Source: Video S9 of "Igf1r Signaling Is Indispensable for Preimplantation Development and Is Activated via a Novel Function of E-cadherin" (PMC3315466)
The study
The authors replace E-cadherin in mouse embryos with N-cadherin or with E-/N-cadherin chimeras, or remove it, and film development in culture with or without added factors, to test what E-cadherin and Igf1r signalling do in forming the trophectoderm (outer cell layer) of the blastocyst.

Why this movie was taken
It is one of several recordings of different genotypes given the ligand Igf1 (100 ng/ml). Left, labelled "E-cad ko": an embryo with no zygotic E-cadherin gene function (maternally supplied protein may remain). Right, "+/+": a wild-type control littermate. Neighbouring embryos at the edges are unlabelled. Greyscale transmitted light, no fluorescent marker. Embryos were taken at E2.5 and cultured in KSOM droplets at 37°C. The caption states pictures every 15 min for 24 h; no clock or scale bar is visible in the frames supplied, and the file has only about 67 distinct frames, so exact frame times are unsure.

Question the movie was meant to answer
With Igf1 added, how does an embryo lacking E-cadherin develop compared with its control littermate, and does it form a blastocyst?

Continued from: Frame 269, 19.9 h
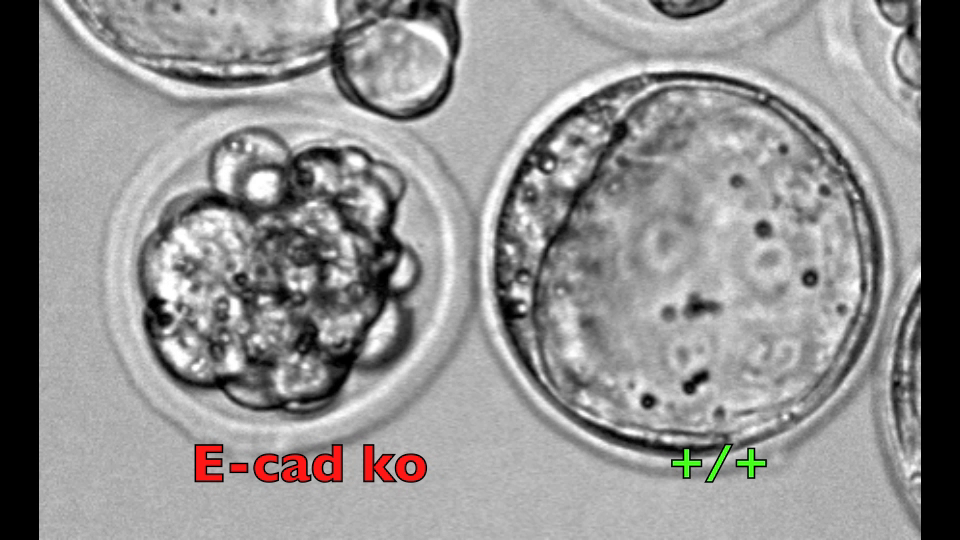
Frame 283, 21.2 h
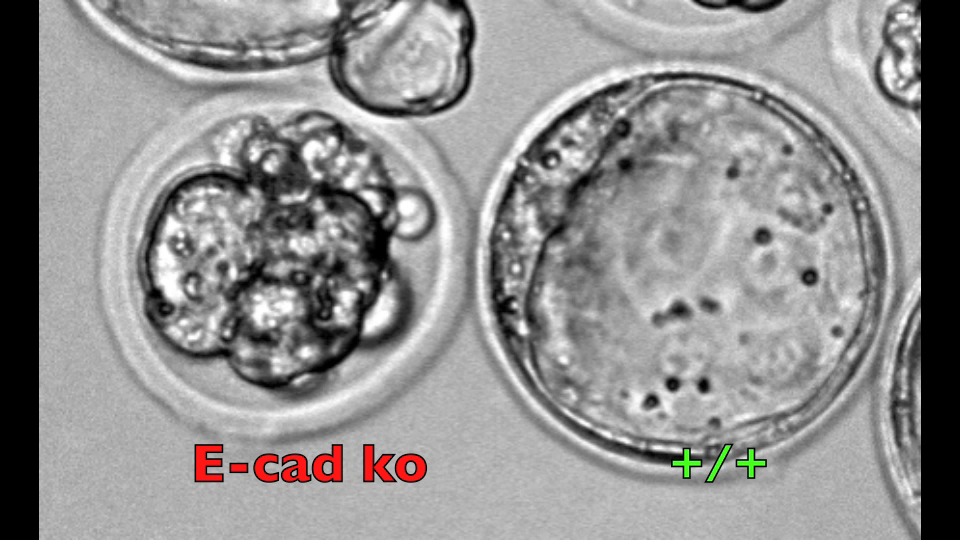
Part of the knockout is now breaking down rather than just rounding up. Its spherical top dome keeps its bright vacuole until about 20.3 h, but by 20.7 h the smooth outline is lost to ragged, granular material. By 21.2 h much of the top cluster is a froth of small vesicles. Such rapid fragmentation probably means cells are dying, by apoptosis or by swelling and lysis, which this contrast cannot separate. The vacuole vanishes with its dome, so it was no early blastocoel. The rest holds together as a few broad lobes with smoother contours, which suggests residual adhesion. The clear bulge above the persistent pale lobe becomes a stable sphere; lasting well over an hour, it now fits a swollen fragment better than an ordinary bleb. Added Igf1 prevents neither this breakdown nor the failure to cavitate.

The wild-type blastocyst keeps its full cavity and widens by about 2–3%, so its seal holds and it is still expanding. The unlabelled neighbour's bulge broadens further by 21.2 h, in keeping with continued herniation.

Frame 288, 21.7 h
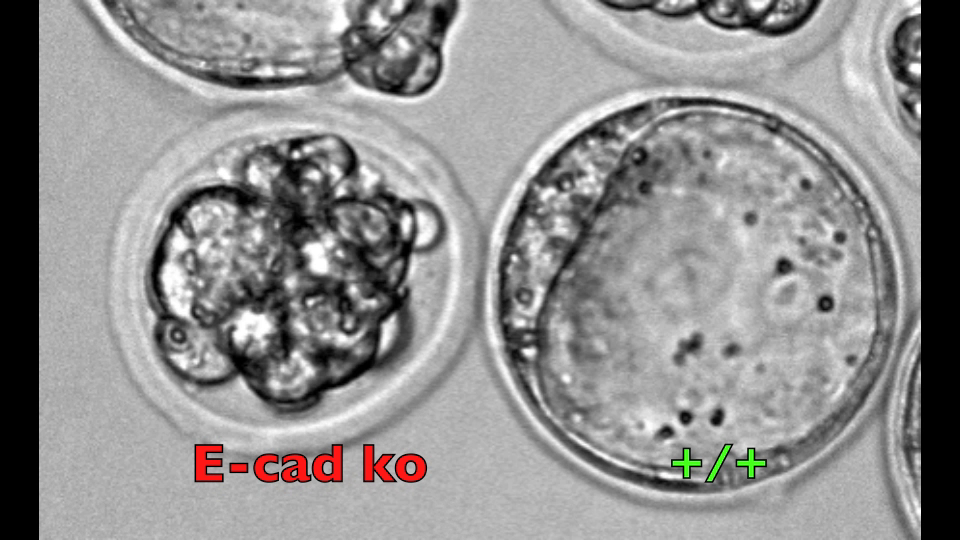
The knockout is coming apart further, and its largest remaining lobe has split. At 21.2 h the big dome away from the control ran smoothly into its lower end; now a cleft cuts off that end as a small separate dome containing a ring-like body. Facing the control, an oval cell beside the clear sphere also gains a sharp border. Weak contacts giving way to cortical tension would explain both, although some refocusing may add to the sharper borders. At the top, part of the froth is replaced by a smooth, rounded dome, so cell death there was probably more local than I suggested. A clear crescent under the large dome's outer edge widens; it may be a vacuole or a trapped pocket of fluid, but is no shared cavity. The clear sphere persists.

The wild-type blastocyst holds its diameter and full cavity, and its inner-cell border straightens slightly.

The unlabelled neighbour's bulge crumples again into folded lobes, so its earlier refilling did not last; repeated collapse suggests cycles of fluid loss or contraction.

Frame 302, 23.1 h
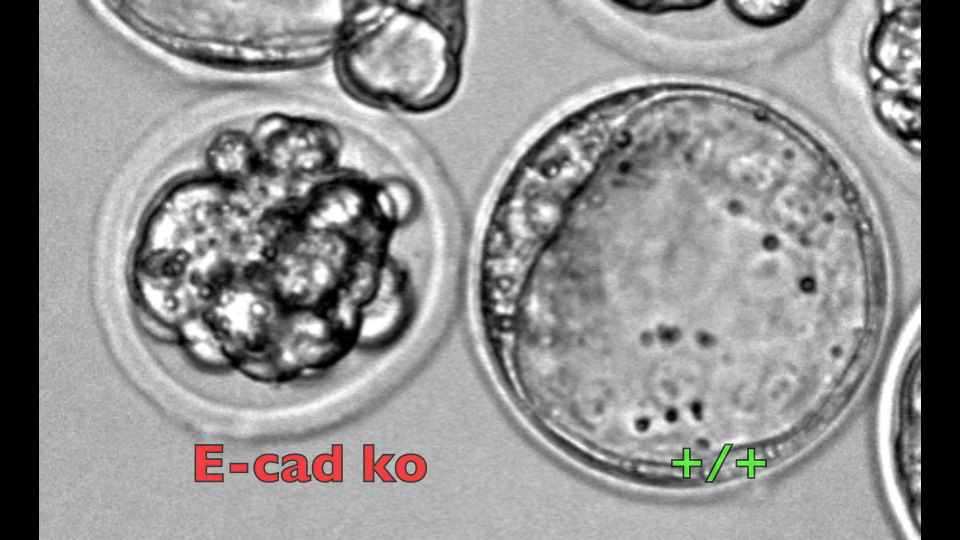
The knockout nears the end of the recording as a cluster of living and probably dying cells, with no blastocoel. The small dome cut off at 21.7 h rejoins the large dome's contour by 22.2 h, so that split was not lasting; residual adhesion or rotation could explain it. At the top, smooth domes become frothy by 22.7 h, then two rounded, granular bodies stand out at 23.1 h, probably cells or fragments held only weakly. The pale lobe facing the control swells markedly from 22.2 h, and another clear swelling at the lower margin is prominent at 22.2–22.7 h but gone by 23.1 h. Such outward swelling suggests fluid entering single cells or weakened membranes, without a shared lumen to collect it; the loss of the second one could be bursting, retraction or rotation. Dense, dark bodies in the large dome may be apoptotic debris, but death remains unproven.

The wild-type blastocyst keeps its full cavity and thin inner-cell cap and widens by about 2%, so its seal holds under the same Igf1.

The unlabelled neighbour's bulge refills into a clear, thin-walled pocket by 23.1 h, which supports repeated collapse and re-expansion.

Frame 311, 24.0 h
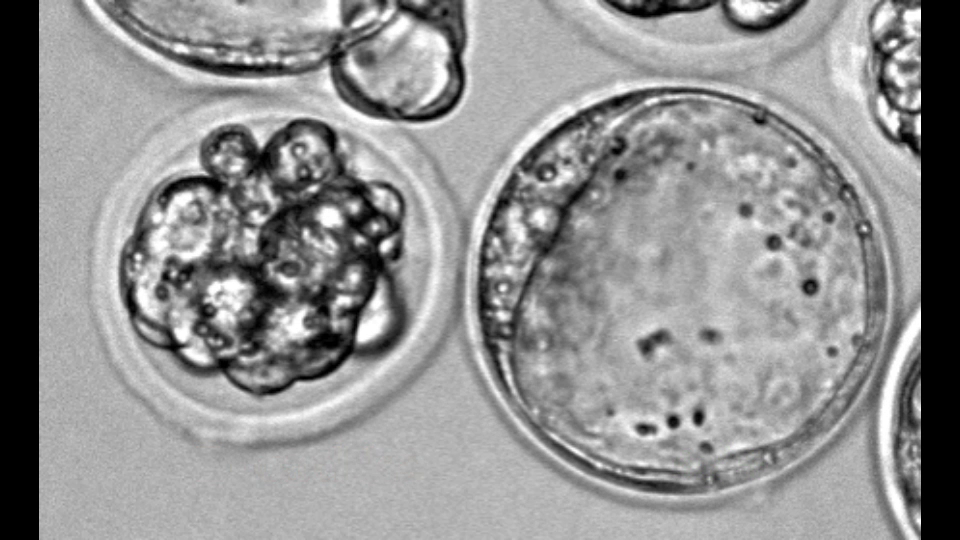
The knockout ends the recording as loosely joined, partly failing cells, without having formed a blastocyst. By 23.6 h the larger granular body at its top has become a smooth, rounded dome with a sharper notch beside it, so that cell or fragment still holds a membrane under tension, and its frothiness did not mean final lysis. Facing the control, a cluster of small lobes replaces the long-lived clear sphere, probably through fragmentation or fresh blebbing, and the pale lobe narrows as if losing fluid or turning. A round, pale outline inside the large dome could be a nucleus, a vacuole or an overlapping cell, but not a shared cavity. The picture is then held to the end, so the later stillness is not biological.

The wild-type littermate keeps its full blastocoel and inner-cell cap, so its seal holds. In this pair, added Igf1 did not substitute for zygotic E-cadherin in building a sealed, fluid-pumping trophectoderm; whether it aided survival cannot be judged without an untreated knockout.

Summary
A preimplantation embryo becomes a blastocyst when its outer cells adhere, polarise and seal as trophectoderm. Known Na/K-ATPase-driven transport then draws water into a shared cavity. The wild-type embryo enlarges its cavity by 2.8 h, has one dominant blastocoel by 9.4 h, and presses its inner cells into a cap by 11.3–14.1 h. Its diameter hardly changes during the first 2.8 h, then rises by some 1% per half-hour picture to about a quarter more by the end, nearly a doubling of volume. Single trophectoderm cells or pockets bulge inward and flatten without any collapse, so its epithelium kept gaining and holding fluid.

The knockout begins as a lobed but cohesive mass, and its outer cells round into domes from about 4.1 h. Maternal E-cadherin is known to allow compaction in such embryos (PMC4996431), so its decline is the probable cause. Contacts then spread and narrow repeatedly, and bright spaces come and go. Frothy breakdown at 20.7–21.2 h suggests local cell death, though some domes become smooth again. At 24.0 h it remains a loose cluster, no larger than at the start, in a zona that has barely changed.

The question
With Igf1 added, this knockout embryo does not form a blastocyst within the recording, whereas its wild-type littermate does. The movie answers that clearly for this pair. At 9.4, 16.5, 19.9 and 24.0 h the knockout consists of separate domes without a lasting shared cavity, while the control has a sealed, fluid-filled blastocoel and an inner-cell cap.

What Igf1 itself does is answered only partly. In a companion movie the same ligand accompanies cavity formation in an embryo carrying an N-/E-cadherin chimera, so a cadherin at the membrane may be needed for Igf1 to help. An E-cadherin knockout given iloprost instead also stays a cluster of domes. Without an untreated knockout, however, a benefit to survival cannot be judged. One pair, a larger control at the start, pictures only about every half-hour on an uncertain clock, and no markers for polarity, junctions, E-cadherin, Igf1r activity or death also limit the conclusion.

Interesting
1. Knockout contacts weaken reversibly: a notch smooths by 17.5 h, and a dome split off at 21.7 h rejoins by 22.2 h. Residual maternal E-cadherin or another adhesion system may remain. Confidence is moderate, because rotation could mimic this. Three-dimensional membrane imaging with E-cadherin staining, or maternal-zygotic removal, would test it.

2. Knockout cells show bright spaces that last one to three hours (14.6–15.6 h, about 17.5–20.3 h) and clear spheres or domes that swell for hours. Cells may still move fluid but lack a sealed lumen to collect it. In other mouse embryos fluid accumulation can be cell-autonomous, filling vacuoles (PMC8096435); dying cells could also swell. Confidence is low to moderate. Ouabain, extracellular dextran, Na/K-ATPase and ZO-1 staining, and death dyes would separate these.

3. An unlabelled neighbour's bulge, probably trophectoderm herniating through its zona, first shows at 12.7 h, shrinks at 14.6 h, and crumples at 18.4 and 21.7 h, refilling over one to two hours each time. The visible wall inside the zona does not retract with it. Leakage with resealing, or contraction emptying the bulge through its neck, could cause this. Confidence is high for the cycles, low for the cause. Dextran entry during collapse, myosin inhibition and genotyping would help.

